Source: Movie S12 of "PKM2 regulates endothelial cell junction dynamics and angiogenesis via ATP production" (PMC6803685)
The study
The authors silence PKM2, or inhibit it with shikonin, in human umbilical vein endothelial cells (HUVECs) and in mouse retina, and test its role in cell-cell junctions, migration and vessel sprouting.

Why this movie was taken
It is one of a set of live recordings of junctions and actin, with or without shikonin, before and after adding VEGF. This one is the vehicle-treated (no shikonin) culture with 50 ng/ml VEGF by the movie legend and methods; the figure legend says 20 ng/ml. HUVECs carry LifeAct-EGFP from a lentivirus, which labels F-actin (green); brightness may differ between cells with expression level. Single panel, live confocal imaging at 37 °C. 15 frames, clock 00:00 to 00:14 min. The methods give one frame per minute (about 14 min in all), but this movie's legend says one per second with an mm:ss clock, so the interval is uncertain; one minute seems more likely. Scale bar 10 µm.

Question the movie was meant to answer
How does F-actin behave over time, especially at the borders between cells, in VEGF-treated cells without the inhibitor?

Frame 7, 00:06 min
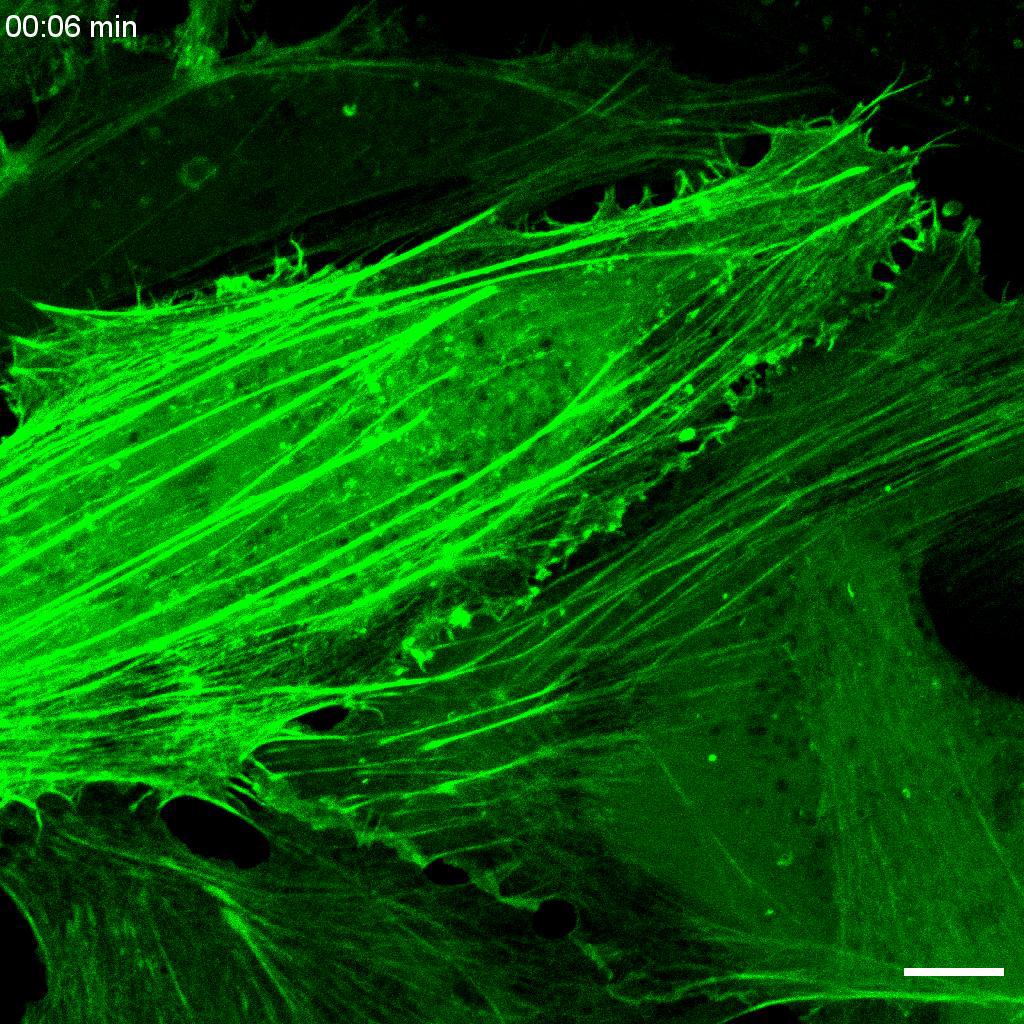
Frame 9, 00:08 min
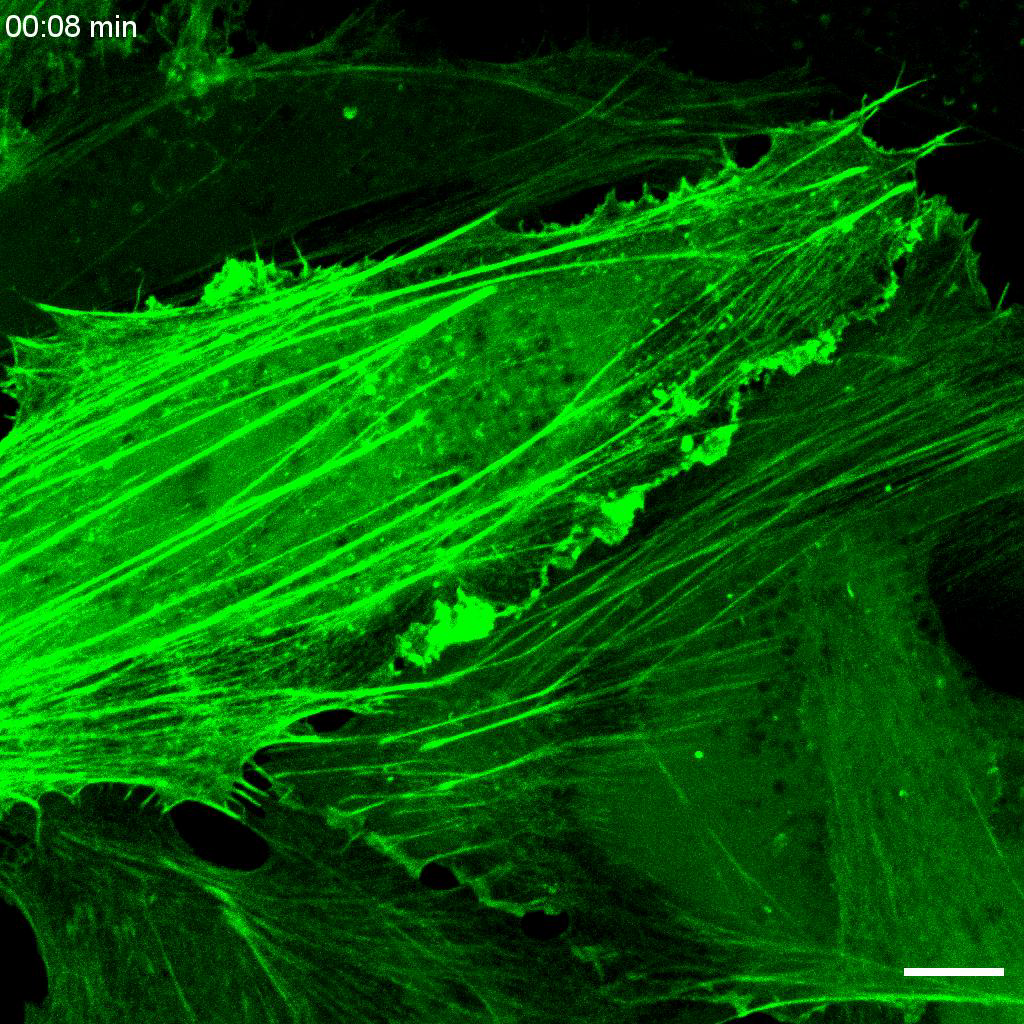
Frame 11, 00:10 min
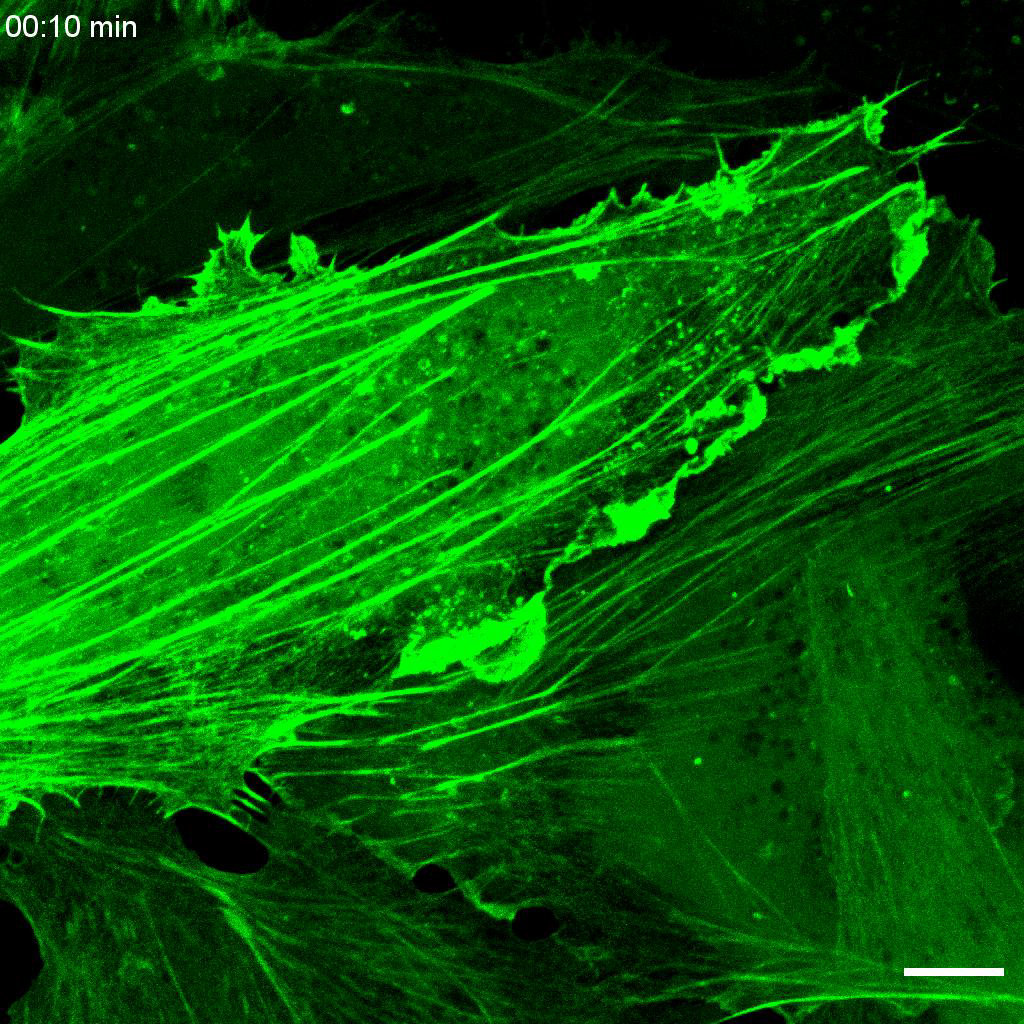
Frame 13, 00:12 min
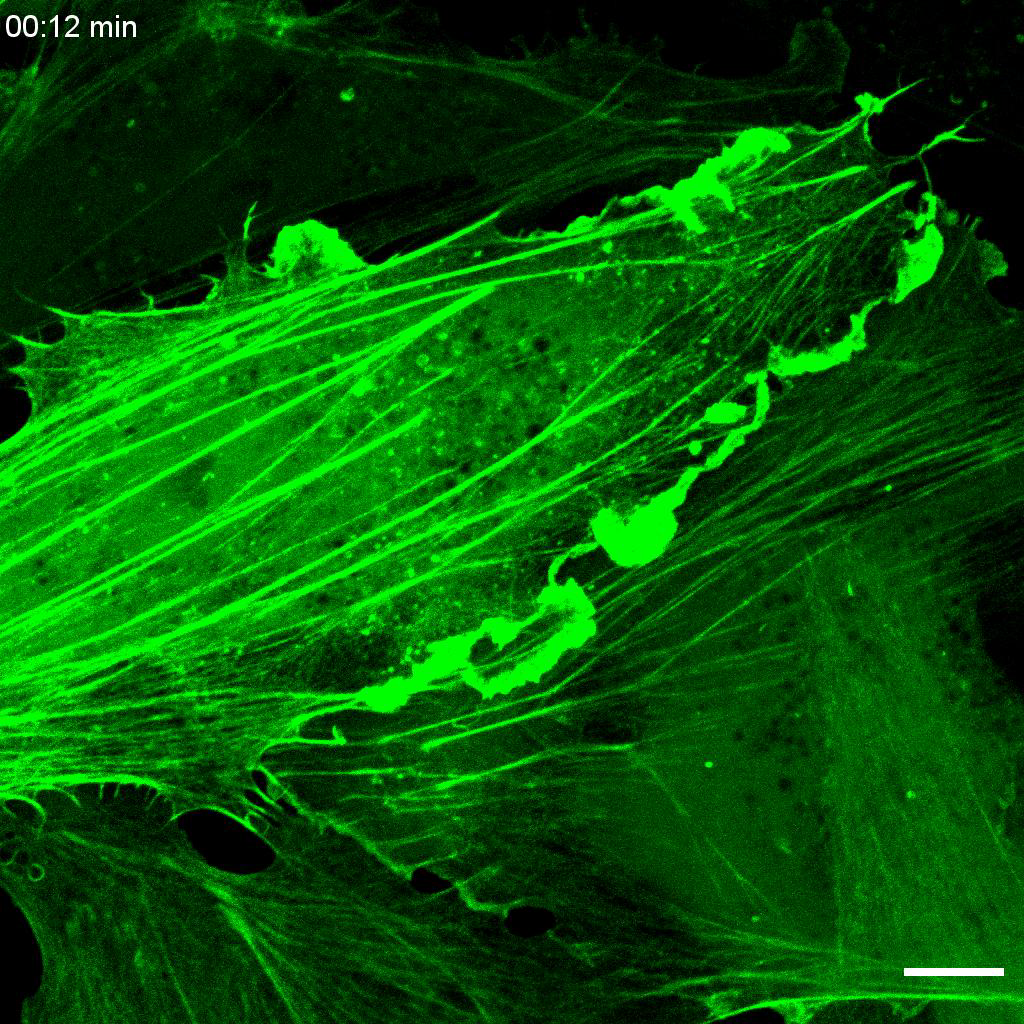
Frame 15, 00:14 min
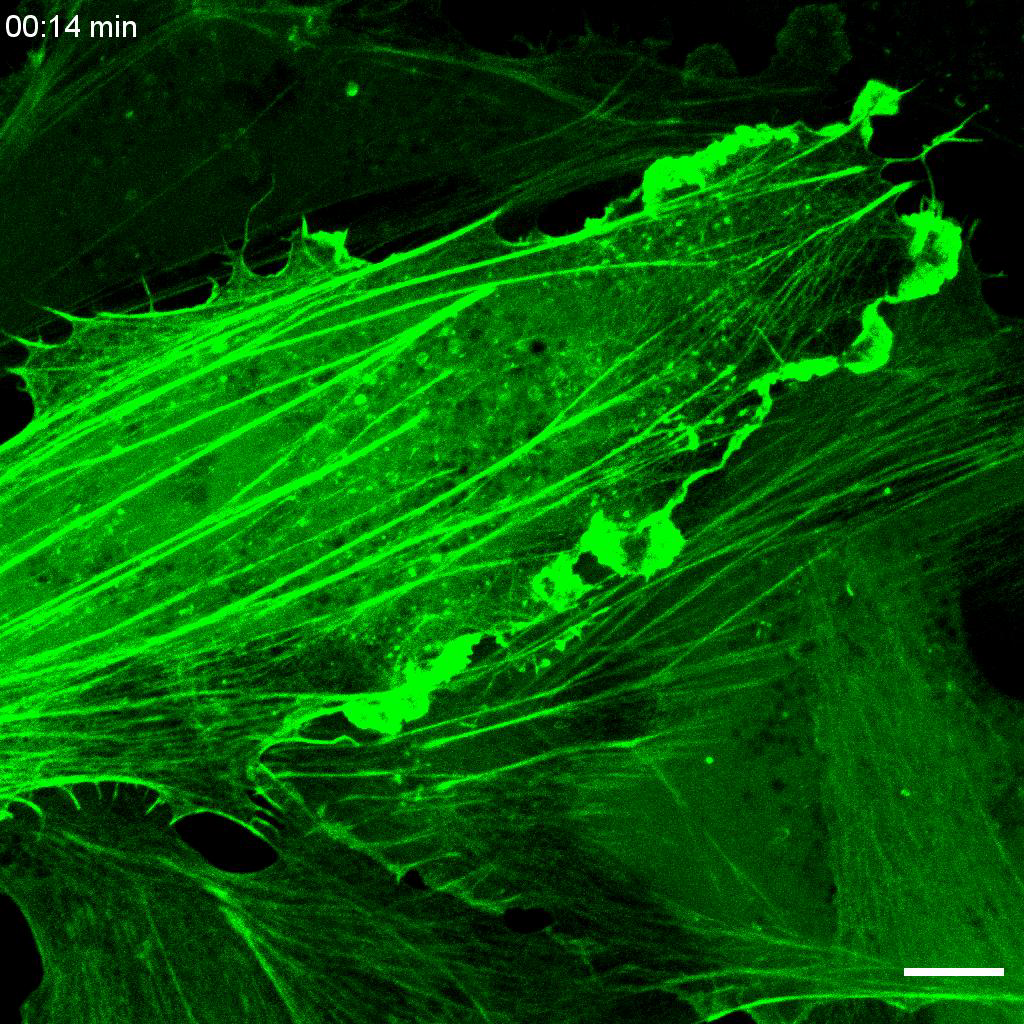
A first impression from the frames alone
The largest ruffle hollows from its centre and splits into two parts that separate along the border. A dense patch becomes a band and a hollow loop (frames 11-13), then breaks into two F-actin masses in frame 14. One lies toward the three-cell corner, the other toward the neighbouring lobe, with a nearly cleared stretch between them in frame 15. The notes treat this as hollowing and collapse. An alternative is an excitable actin wave: assembly spreads outward, the centre becomes refractory, and two fronts travel in opposite directions along the margin. Such waves are known in other cell types; applying the idea to these junctional lamellipodia is inference. It would give a simple rule for why JAIL are intermittent.

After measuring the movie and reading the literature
A junction ruffle spreads, clears inside, then splits
In one blood-vessel cell given VEGF, a bright actin ruffle at the border with its neighbour spread both ways along the border, lost actin in its older middle and ended as two masses; several other ruffles also cleared from the inside, but only this one split widely, and a true actin wave is not shown.

First, what could not be tested: no dead time (two frames follow the split), no true front speed, no signalling reporter, no depth. The split itself occurs in 1 of 7 large ruffles measured, all but two of them in one cell.

What is seen is clear. After VEGF, broad actin-rich flaps push out along the central cell's borders. The largest starts as one patch in frame 9, lengthens both ways at about 2 µm per frame, pushes outward about 6.5 µm in three frames, then stalls. Its middle darkens and by frame 14 two masses stand about 7 µm apart, 8 µm in frame 15. Drift is small and brightness steady, but the ruffle is saturated.

The wave reading is half supported. Clearing runs outward from the seed in 6 of 7 ruffles, including one of two in cells given shikonin plus VEGF. In the target's right arm, onset and clearing both follow distance and only 17-20% is still lit at the end. Yet any ruffle moving outward would give that order. The left arm lengthens without clearing: about 60% is still lit, and one point stays bright for six frames. The right mass is drawn inward in frame 15. Part of the early hollow is space enclosed between an old band and a new crescent. One spot relit after a single dim frame. Some masks show a second patch in frames 9-10, so merging of separate patches is possible. Weaker ruffles were already there in frames 1-8.

The safest account is a junctional lamellipodium that assembles at its rim and loses actin in its older part, close to the known JAIL cycle. Excitability is an inference with about one chance in five. Folding out of the focal plane is not excluded, although the neighbour's fibres stay sharp in the cleared area.

The source paper counts JAIL and says VEGF enlarges them; the passages, Fig. 7 and Fig. S6 show nothing on hollowing, splitting or fronts. The nearest result is in dorsal ruffles of fibroblasts, where expanding actin waves split into two pulses moving in opposite lateral directions. This would be a new setting for a known behaviour. Imaging every few seconds in depth, with a membrane marker and an Arp2/3 or Rac reporter, over several cycles, would settle it.

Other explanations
1. Ordinary lamellipodium growth and retraction, no excitability. For: matches the published JAIL cycle; left part persists, right part is drawn in at the end; split in only 1 of 7. Against: the right arm advances while the area behind it darkens. About 45%; it overlaps the main description and these data cannot separate it from a wave.
2. One sheet folding or leaving the focal plane. For: single plane, coarse sampling, saturation. Against: the neighbour's fibres stay sharp in the cleared area, drift is small, clearing follows distance from the seed. About 15-20%; not excluded without z.
3. Two or more patches ignited separately and merged before parting. For: second bodies in frames 9-10 under some masks, with one 0.4-1.1 µm away in frame 10. Against: one clear seed in the frame-9 images and onset order that follows it. About 20%, raised from 10-15% after checks.
4. Image artefact. Small drift, no repeats, flat brightness. Under 3%.

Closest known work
Nearest: PMC4289068 (passages opened), circular dorsal ruffles on fibroblasts. Waves start at a point, expand, split into arcs or into two pulses running in opposite lateral directions, slow near edges and annihilate on collision; one example 0.10 µm/s, about 6 min period. Same: point start, expansion, inside clearing, one split, slowing. Differs: dorsal ruffles, many cycles measured; here junctional ruffles, one split, about a third of that speed. Left as new: inside-out clearing in 6 of 7 junctional ruffles and one wide split in VEGF-treated HUVECs.
- PMC7815704 (passages opened): JAIL protrude by Arp2/3, overlap the neighbour, lose actin at the front and retract. Same structure and life cycle; no split or lateral front in the passages read.
- PMC5738342 (passages opened): VEGF-induced JAIL in HUVECs; 'wave-like' there describes junction shape.
- PMC6119192 (passages opened): oscillating junction-based lamellipodia in zebrafish, median 6 min, with front and rear junctions; no split in the passages read.
- PMC7411154 (passages opened): Coronin 1B with F-actin at the JAIL leading edge.
- PMC7380942 (passages opened): Rac/Rho waves in migrating cells.
- PMC5481797 (abstract only): dorsal ruffles as bistable fronts.
Ten keyword searches found no JAIL splitting into diverging fronts; the search covers open-access titles and abstracts only.

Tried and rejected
Drift, repeat and brightness checks: no artefact. Red channel for headroom above saturation: none. Thresholds 180/215/245: tip motion and split hold at 180 and 215, not testable at 245. Kymograph over all frames: earlier activity at the site, no clear repeat period. Tip tracking in S14: contaminated by other bright pixels, numbers not used. Automatic tracker over four LifeAct movies: also picked up cell body and stress fibres, so used only to choose ruffles, and its body counts vary with the mask. Clearing order as a test of a wave: positive in 6 of 7 but also expected from plain outward movement, so not decisive. Refractory time: not measurable.

